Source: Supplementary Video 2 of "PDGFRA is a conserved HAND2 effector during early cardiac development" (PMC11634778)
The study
The authors make several hand2 mutant alleles in zebrafish and study what Hand2 does in early heart formation, and through which parts of the protein and which genes it acts.

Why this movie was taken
It follows hand2 reporter-expressing cells in a living embryo homozygous for hand2 FLD, a deletion of the full hand2 locus (null allele). Supplementary Video 1 shows a wild-type sibling for comparison. TgBAC(hand2:EGFP) (called blue, looks cyan in the frames) marks cells in which the hand2 reporter is active; Tg(kdrl:mCherry) (magenta) marks endothelial cells. Single panel. Light-sheet time-lapse from 16 to 24 hours post-fertilization; the embryo was mounted in its chorion in 0.5% agarose at 28.5 °C, without anaesthetic, and stacks from four angles were processed as z projections. Frame interval, scale and orientation are not stated; no clock or scale bar is visible in the first and last frames.

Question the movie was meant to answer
Where are the hand2 reporter-expressing cells, and what do they do over this period, when hand2 is missing?

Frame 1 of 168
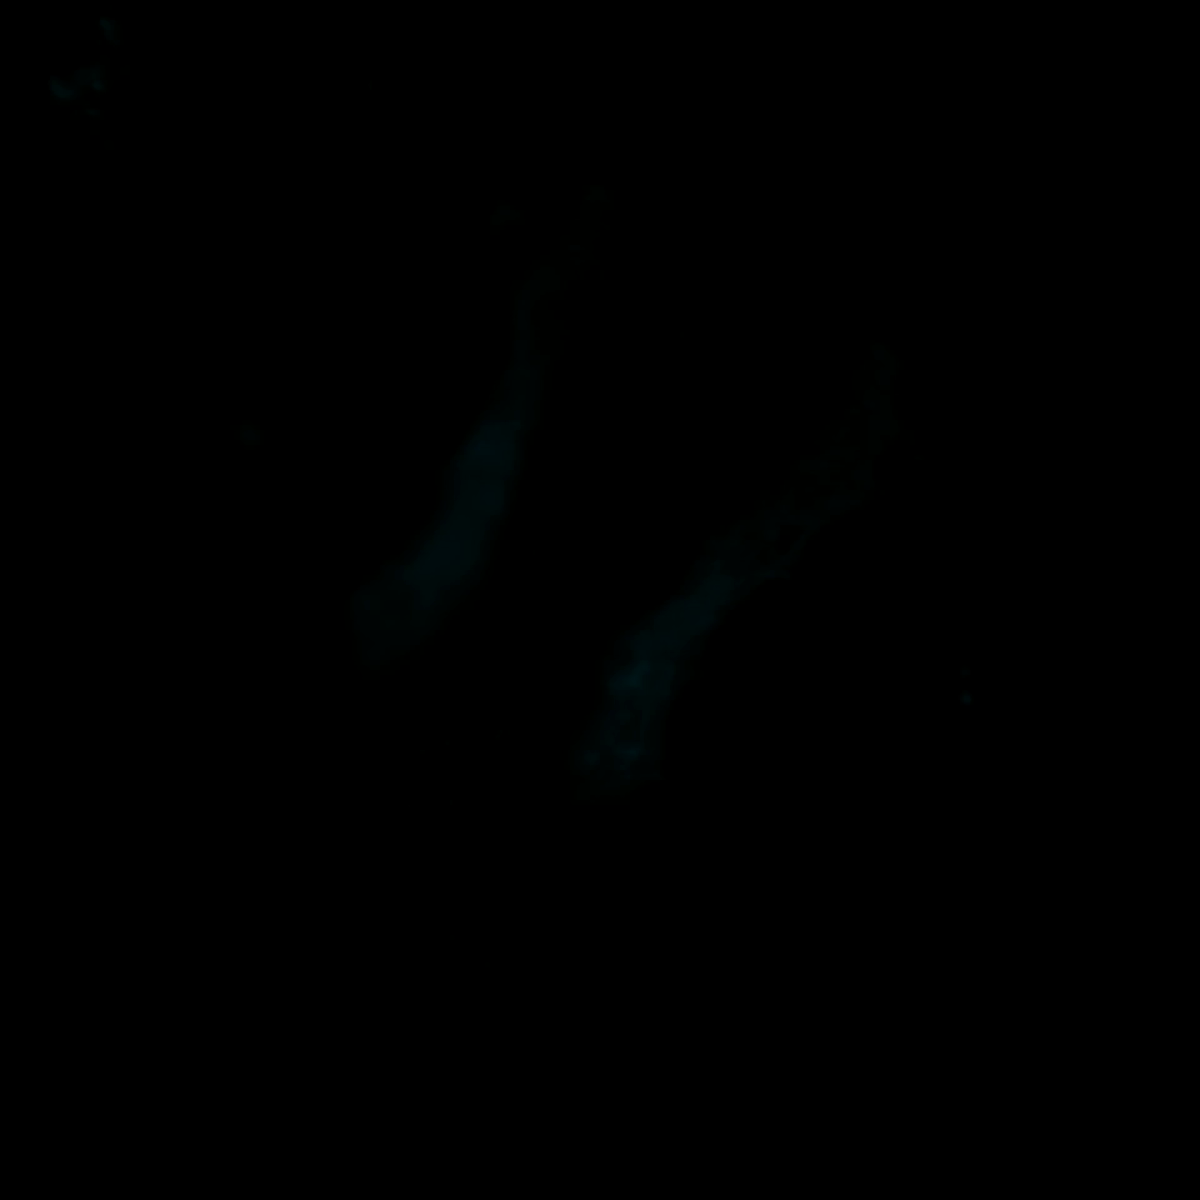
The anterior lateral plate mesoderm of this hand2-null embryo lies as two separate bands, one on each side of the midline, at about 16 hpf. In wild-type zebrafish, heart precursors in these bands move medially as epithelial sheets, fuse at the midline around endocardial precursors into a cardiac disc, and by about 24 hpf remodel it into a linear tube. Hand2 is a bHLH transcription factor. Known hand2 mutants form too few cardiomyocytes and fuse poorly, partly through disturbed epithelial polarity and excess fibronectin. The bands also hold non-cardiac cells, such as pharyngeal, pectoral fin and mesothelial precursors, so reporter activity alone does not identify a cardiomyocyte.

The movie asks whether these cells are made, stay put or converge without Hand2. The EGFP reports hand2 regulatory activity from a transgene, so it can mark the cells even though the gene is deleted.

Both bands already express it, so switching the reporter on does not require Hand2. Expression is weak, at its peak about half as bright as in the wild-type sibling movie if the settings match, and highest in one stretch of each band, probably reflecting regional activity or cell density. A wide reporter-negative gap separates the bands, about as wide in the image as in the sibling at this age, so the two embryos start alike. Only EGFP is shown here, so nothing can be said about endothelium.

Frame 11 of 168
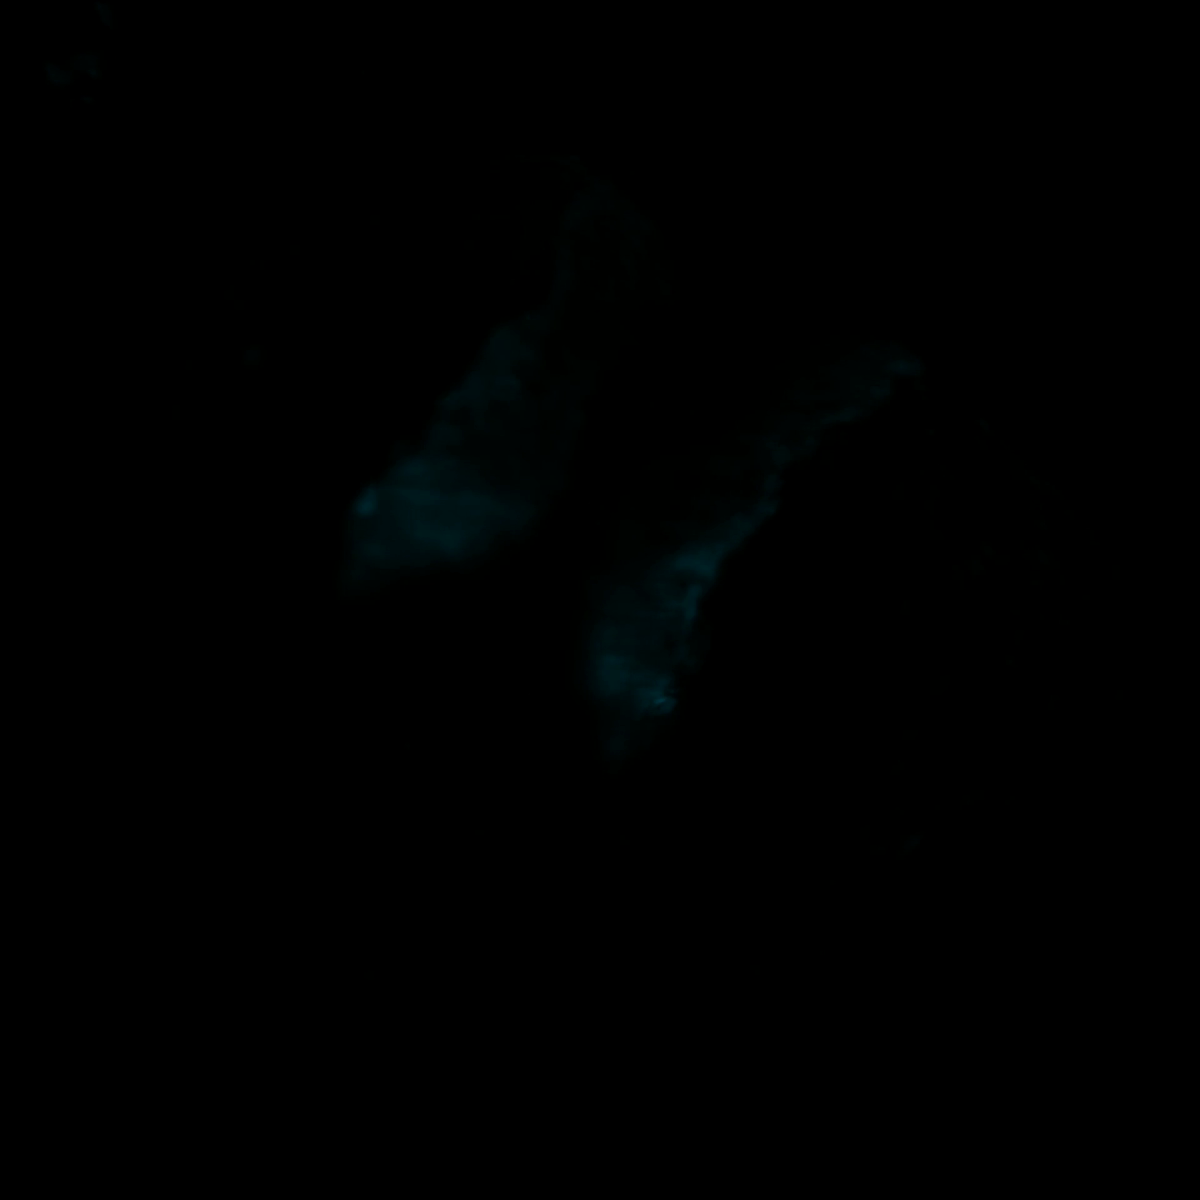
Over roughly an hour and a half (to about 17.5 hpf), the hand2 reporter-expressing bands broaden toward each other, so early medial spreading begins without Hand2. The narrowest gap shrinks by about a third to a half, nearly all of it in the first 70 minutes, and then stops closing, although brightening reporter in faint medial cells could add to this. In the wild-type sibling the two fields are already making contact by this age, so the delay is probably a mutant effect. At first each band widens in place rather than sliding inward as a block; near the end of the interval one field begins to shift outward.

The wider end of each band also draws back along its length, more in one band than the other. Cell rearrangement or sheet flattening could turn length into width, but tissue tilting in this projection could do the same, and single cells cannot be followed here. These spreading cells need not be cardiac.

EGFP rises gradually, probably through continued transcription and protein accumulation, and becomes strongest in the wider end and, in one band, along its lateral margin. That patchiness may reflect local crowding. The endothelial channel is not shown, so the bands' relation to endothelium remains unknown.

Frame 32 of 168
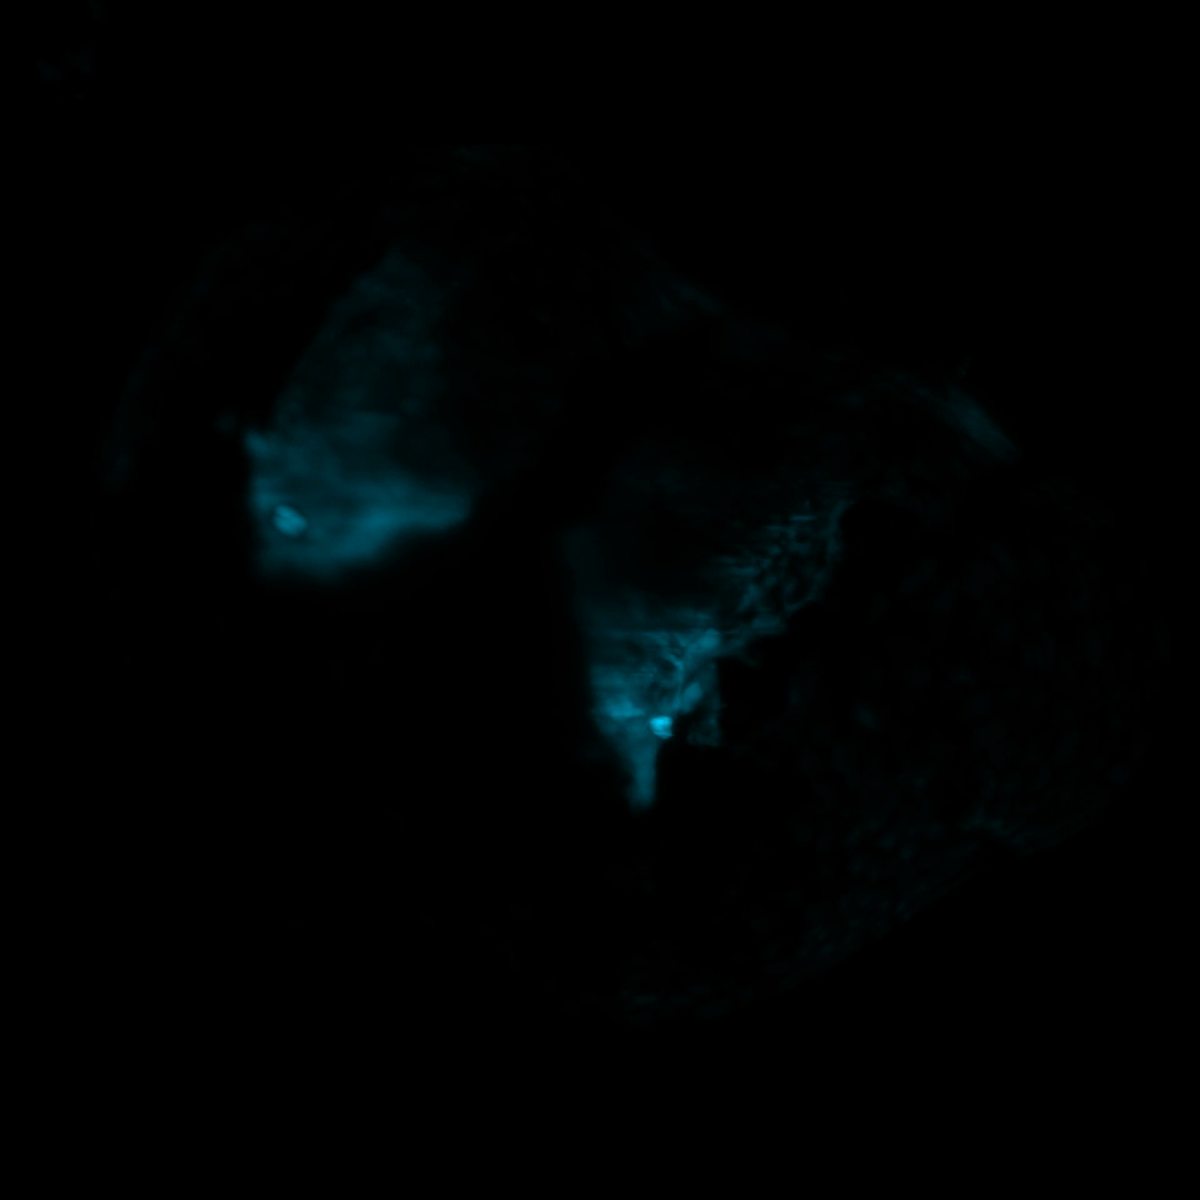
Over about three hours (to roughly 20.5 hpf), the two hand2 reporter-expressing fields fail to close the midline gap. Their bright cores move further apart, to roughly one and a half times the earlier spacing, while a dim medial apron keeps the narrowest gap about unchanged. In the wild-type sibling the fields join at the midline by about 18 hpf, so this is failed convergence rather than immaturity. One field moves away almost as a whole, carrying a bright, cell-sized spot with it, while the other shifts outward less; growth or rotation of the embryo could add to this one-sided shift.

The tissue still changes shape. The shifting field draws out a medial point, and the other gradually extends a narrow tail from its wide end while its lateral margin opens into a mesh. The mesh suggests looser cell contacts, but horizontal streaking there is probably a light-sheet artifact. Meanwhile scattered, faint reporter-positive cells become visible across the yolk, in the mutant as in the sibling. In wild type, lateral-most hand2:EGFP cells spread over the yolk as mesothelial precursors (PMC8967825), so these are probably such cells.

EGFP continues to rise, so these cells keep the reporter active without Hand2. The bright spots last for hours, and the sibling carries a similar one in each field, so they are unlikely to be dying mutant cells.

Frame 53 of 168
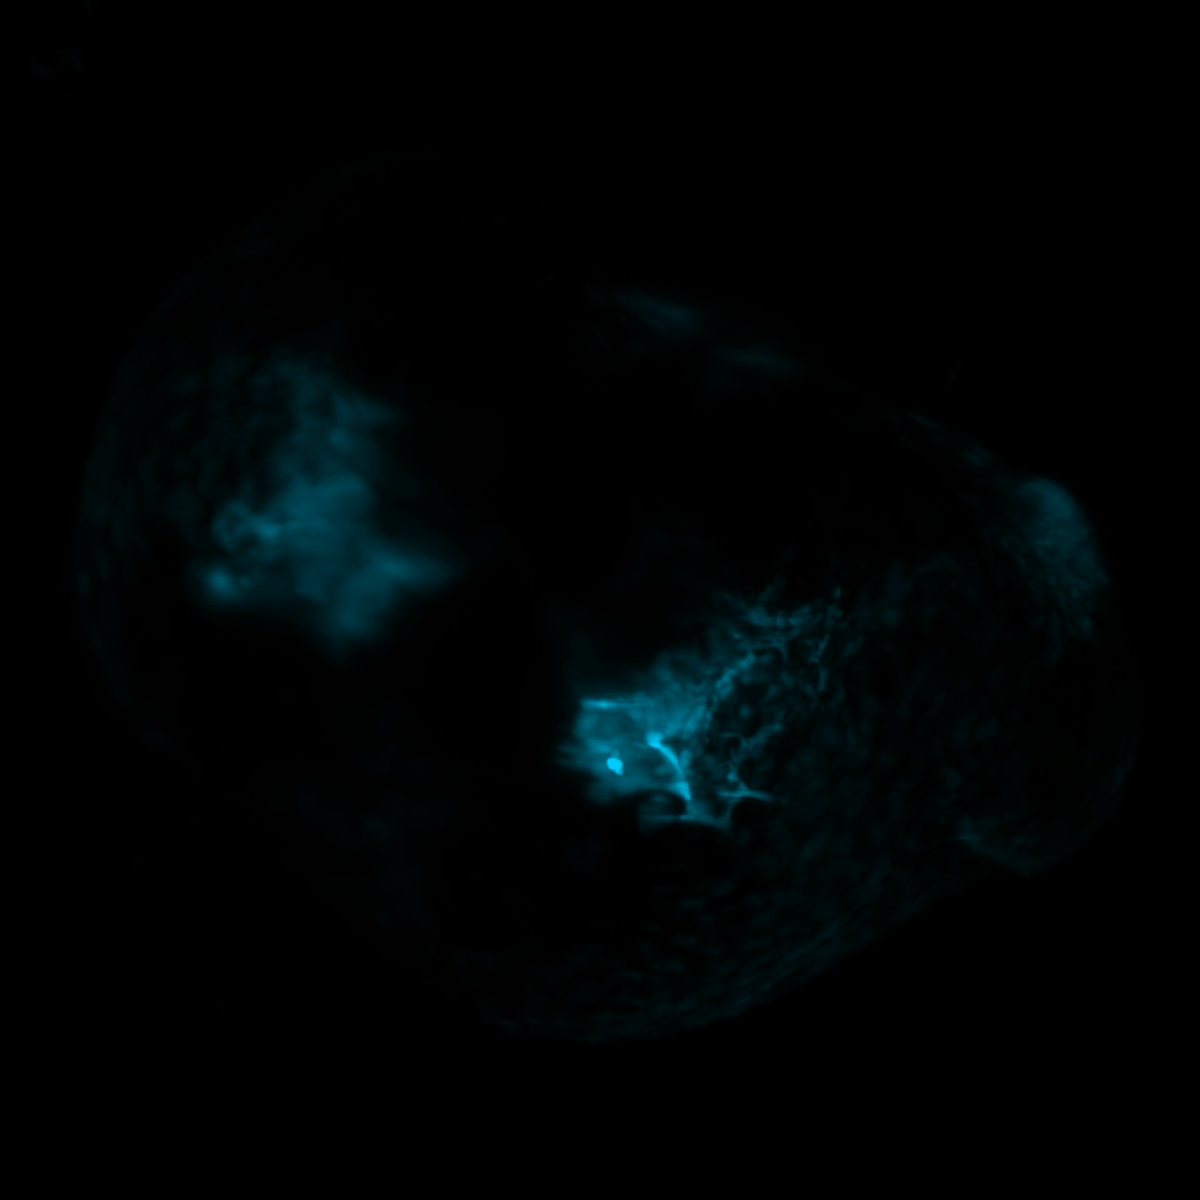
By about 23.6 hpf the hand2-null fields still fail to meet, more than five hours after the wild-type sibling's fields have joined, and their lateral cells have become more mesenchymal-looking. In one field the mesh opens into branched strands around dark holes. One bright cell or cell group beside it draws out into a long process over about an hour, so this cell is alive and motile. The other field loses its smooth lateral margin and breaks into strings and small loops. Weakened epithelial adhesion or polarity could cause this. However, lateral hand2-expressing cells normally spread in a mesh over the yolk as mesothelial precursors (PMC8967825), and the sibling's lateral margin also frays, though less, so the mesh is not simply a mutant defect. Scattered reporter-positive cells now cover much of the yolk beside this field, so lateral spreading goes ahead while medial fusion does not. Tailward, a reporter-positive streak at the embryo's edge thickens into a mound, perhaps pectoral fin precursors.

The narrow tail shortens into the field's compact core, reversing the earlier extension. Neither medial edge makes sustained progress inward, and one field moves further outward. Embryo rotation confounds the distance but cannot explain fields that never touch. Reporter activity persists.

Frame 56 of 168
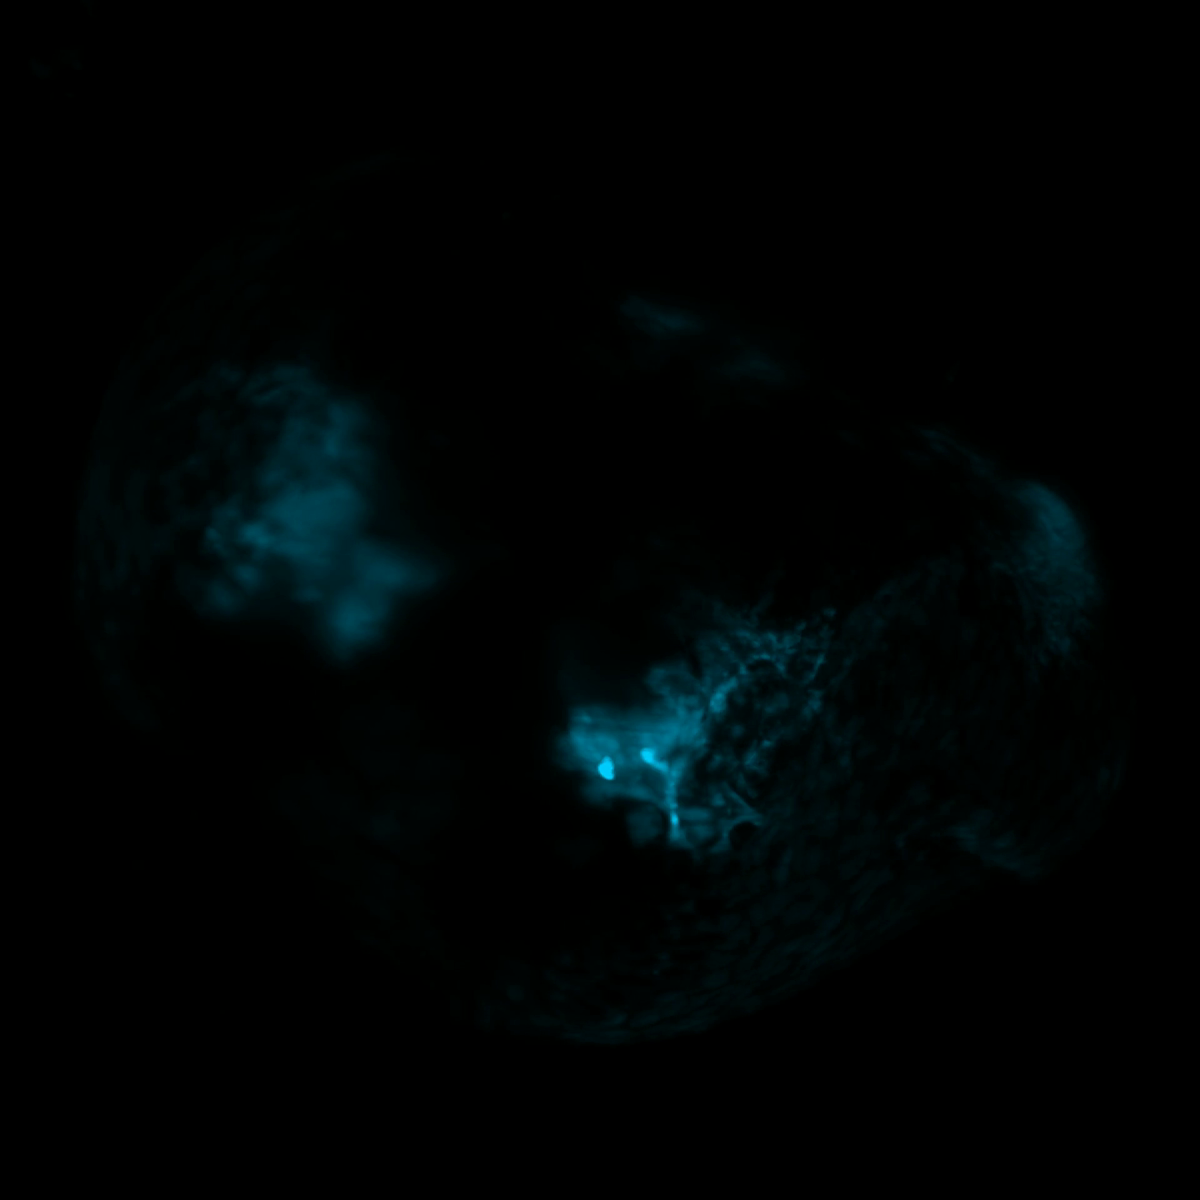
The lateral hand2 reporter-expressing cells of the brighter field remake their connections within about 25 minutes (to 24 hpf), so the mesh is a motile, changing network rather than a fixed tear in the sheet. A strand along its edge breaks up into short struts and small loops, while the bright elongated cell or cell group changes from a smooth arc to a longer, thinner, kinked process. Such speed suggests cytoskeletal protrusion and retraction with short-lived cell contacts, since new gene expression would act more slowly. This shows that these cells stay motile without Hand2, though not that the loose organisation is caused by its loss.

The medial core stays compact, apart from rounded lobes that bulge from one margin, perhaps cells loosening there. Its bright spot keeps its compact shape while its neighbours remodel, as a rounded cell would. In the opposite field the lateral loops break into granules. The midline gap does not close, so the EGFP record ends with the heart fields still on opposite sides at 24 hpf, whereas the wild-type sibling then has one continuous reporter-positive mass.

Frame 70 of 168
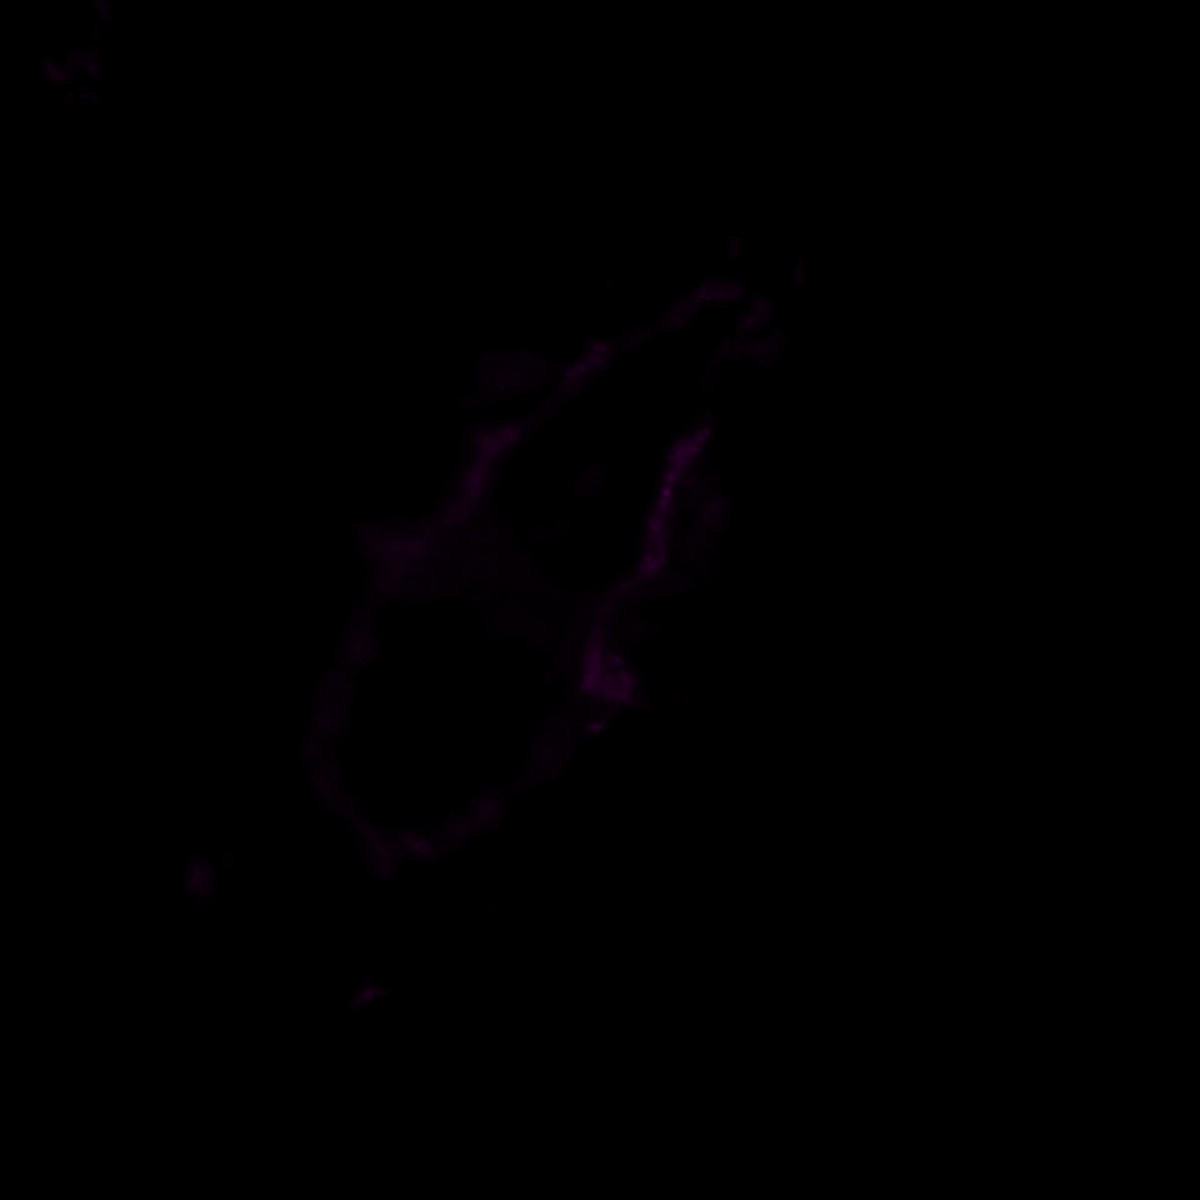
The endothelial cells of the hand2-null embryo assemble into an early vascular network, so Hand2 is not needed for angioblasts to form or link up. Only kdrl:mCherry is shown now, restarted from 16 hpf, so the missing EGFP does not mean hand2 reporter-expressing cells were lost.

This frame is near 18 hpf. kdrl:mCherry is barely detectable at first. Over about an hour, two broken cords flanking the midline brighten and join into a beaded, almost closed loop, probably by angioblast migration and cell contact, although accumulating mCherry also reveals faint cells. A dim bridge spreads between the cords, at roughly a tenth of the brighter cord's intensity. In wild type, endocardial precursors reach the midline by about 16.5 hpf and lie at the core of the cardiac disc by 20 somites (PMC9148566), and in the wild-type sibling a kdrl-positive band joins the cords across the midline at this age, about as bright as the cords. The dim bridge lies in a similar place, so some endocardial precursors may reach the midline without Hand2, but far fewer, and kdrl alone cannot distinguish them from other head endothelium.

